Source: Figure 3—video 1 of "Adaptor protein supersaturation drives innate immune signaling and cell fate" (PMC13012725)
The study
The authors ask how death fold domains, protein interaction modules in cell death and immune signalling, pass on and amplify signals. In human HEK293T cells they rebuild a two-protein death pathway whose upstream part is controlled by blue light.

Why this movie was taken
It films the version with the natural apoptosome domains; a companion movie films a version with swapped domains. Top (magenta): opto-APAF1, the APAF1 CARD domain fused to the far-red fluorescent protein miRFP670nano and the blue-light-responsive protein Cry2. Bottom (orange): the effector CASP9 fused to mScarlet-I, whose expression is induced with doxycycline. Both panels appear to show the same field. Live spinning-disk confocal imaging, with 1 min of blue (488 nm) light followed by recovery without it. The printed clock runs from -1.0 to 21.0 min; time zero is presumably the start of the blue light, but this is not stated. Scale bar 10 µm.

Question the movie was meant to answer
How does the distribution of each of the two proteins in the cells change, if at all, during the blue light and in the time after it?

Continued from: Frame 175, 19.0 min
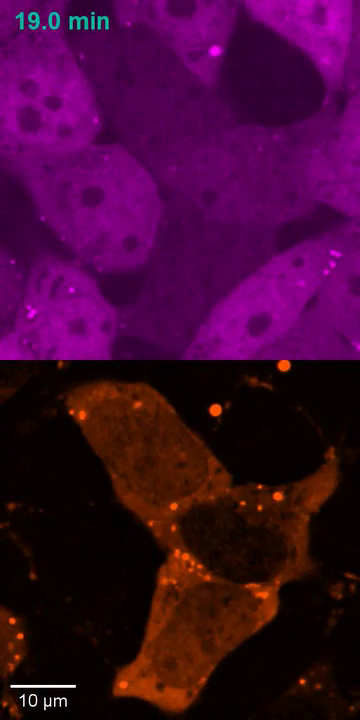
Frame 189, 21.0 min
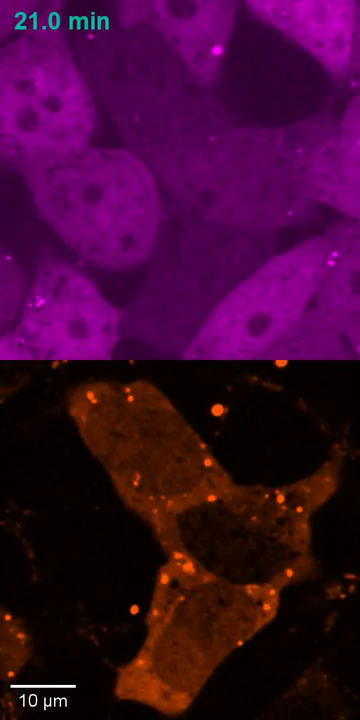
CASP9 ends the movie mostly dispersed, about 20 min after the blue pulse should have ended, so its light-driven assembly is largely reversible here. Cell interiors and the CASP9-poor nucleus stay smooth at 20.0 and 21.0 min despite another focal shift, which supports lasting release. CARD contacts therefore probably slow CASP9's dispersal without sustaining assembly once Cry2 reverts. In another CARD pathway tested with a similar Cry2 tool, BCL10 assemblies kept elongating after their seed clusters had dissolved (PMC9342958); CASP9 shows no such growth here.

Bright CASP9 bodies remain at cell edges and the junction, where several form an irregular touching mass. Along the upper cell's edge they are about as numerous as before light, and elsewhere somewhat more so. Several, including ones at the upper cell's end and beside the CASP9-poor nucleus, match faint opto-APAF1 specks, so residual scaffold may still hold some bodies. Others lack visible partners and could be slow remnants or pre-light aggregates.

A round CASP9 body beside the lower cell, visible from 20.0 min, shows no budding from it and may be debris. The central cells remain spread, so no death is visible within this period; with no viability dye or caspase reporter, earlier stages of death could be missed.

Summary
In this stripped-down apoptosome, Cry2 clusters APAF1 CARDs in light, and the clusters probably recruit CASP9 through CARD-CARD contacts. Before light (-1.0 min) both proteins were mostly dispersed, with some pre-existing puncta. From 0.0 to 0.3 min opto-APAF1 clustered, starting mainly in nuclei in several neighbours, and CASP9 followed with almost no lag. By 0.9 min much of CASP9 had left the diffuse pool for round bodies in cytoplasm and nuclei, many matched by opto-APAF1 in the CASP9-expressing cells.

In presumed darkness, opto-APAF1 dispersed first: by 4.0 min the share held in neighbours' puncta had about halved, and by 10.0 min little was left, as Cry2 reversion predicts. CASP9 followed gradually, minutes behind. The central cells held roughly 160 CASP9 bodies at 3.0 min, 123 at 6.0, 71 at 10.0 and 45 at 12.0 min, while diffuse CASP9 rose. Larger bodies docked and rearranged. After 12.0 min the number changed little, ending near 40, compared with about 20 before light, mostly at edges and junctions. The central cells stayed spread without clear blebbing.

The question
Both proteins changed from mostly diffuse to clustered within seconds of light, then largely returned. Opto-APAF1 dispersed first and CASP9 dissolved steadily a few minutes later, so its assembly was not lastingly self-sustaining here. This contrasts with BCL10, which kept assembling after its light-driven CARD seeds dissolved (PMC9342958).

The movie answers the distribution question clearly for assembly (-1.0, 0.3 and 0.9 min) and for the overall reversal (3.0, 6.0 and 12.0 min). It answers only partly how complete reversal was and whether CASP9 ever stood without scaffold. The image labelled 2.0 min is so like the one at 1.0 min that it may have been taken seconds later, and the CASP9 image then brightens abruptly, background included, so CASP9 intensities before and after cannot be compared. Focus shifted, opto-APAF1 is faint in the CASP9-expressing cells, and late lower-left clusters match pre-light ones in number. Only three main cells, one pulse and no CARD mutant are shown.

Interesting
1. CASP9 lags opto-APAF1 during disassembly. In the CASP9-poor nucleus at 6.0 min, opto-APAF1 at CASP9 puncta averaged only about a quarter of its level at the end of the pulse, while most puncta remained; a trace of enrichment lasted to about 10 min. CARD contacts may slow release, or a little scaffold may suffice. I am fairly confident of the lag, less that larger bodies last longer, because many late edge bodies may predate light. Volumetric imaging after pulses of different lengths, with CARD-interface mutants and varied CASP9 levels, would test this.

2. Cells with the most CASP9 contain little opto-APAF1. Cells high in both may have died earlier, or expression may simply vary. The pattern is clear in this field, but the cause is a guess. Flow cytometry before and after doxycycline, with and without a caspase inhibitor, would separate these.

3. CASP9 bodies touch, form lobed groups and sometimes separate again (5.0–10.0 min). They may be gel-like or only slowly fusing, rather than freely liquid. Confidence is low to moderate because of focus and minute-scale sampling. Fast three-dimensional tracking and bleaching half of a body would reveal internal mixing and true fusion.

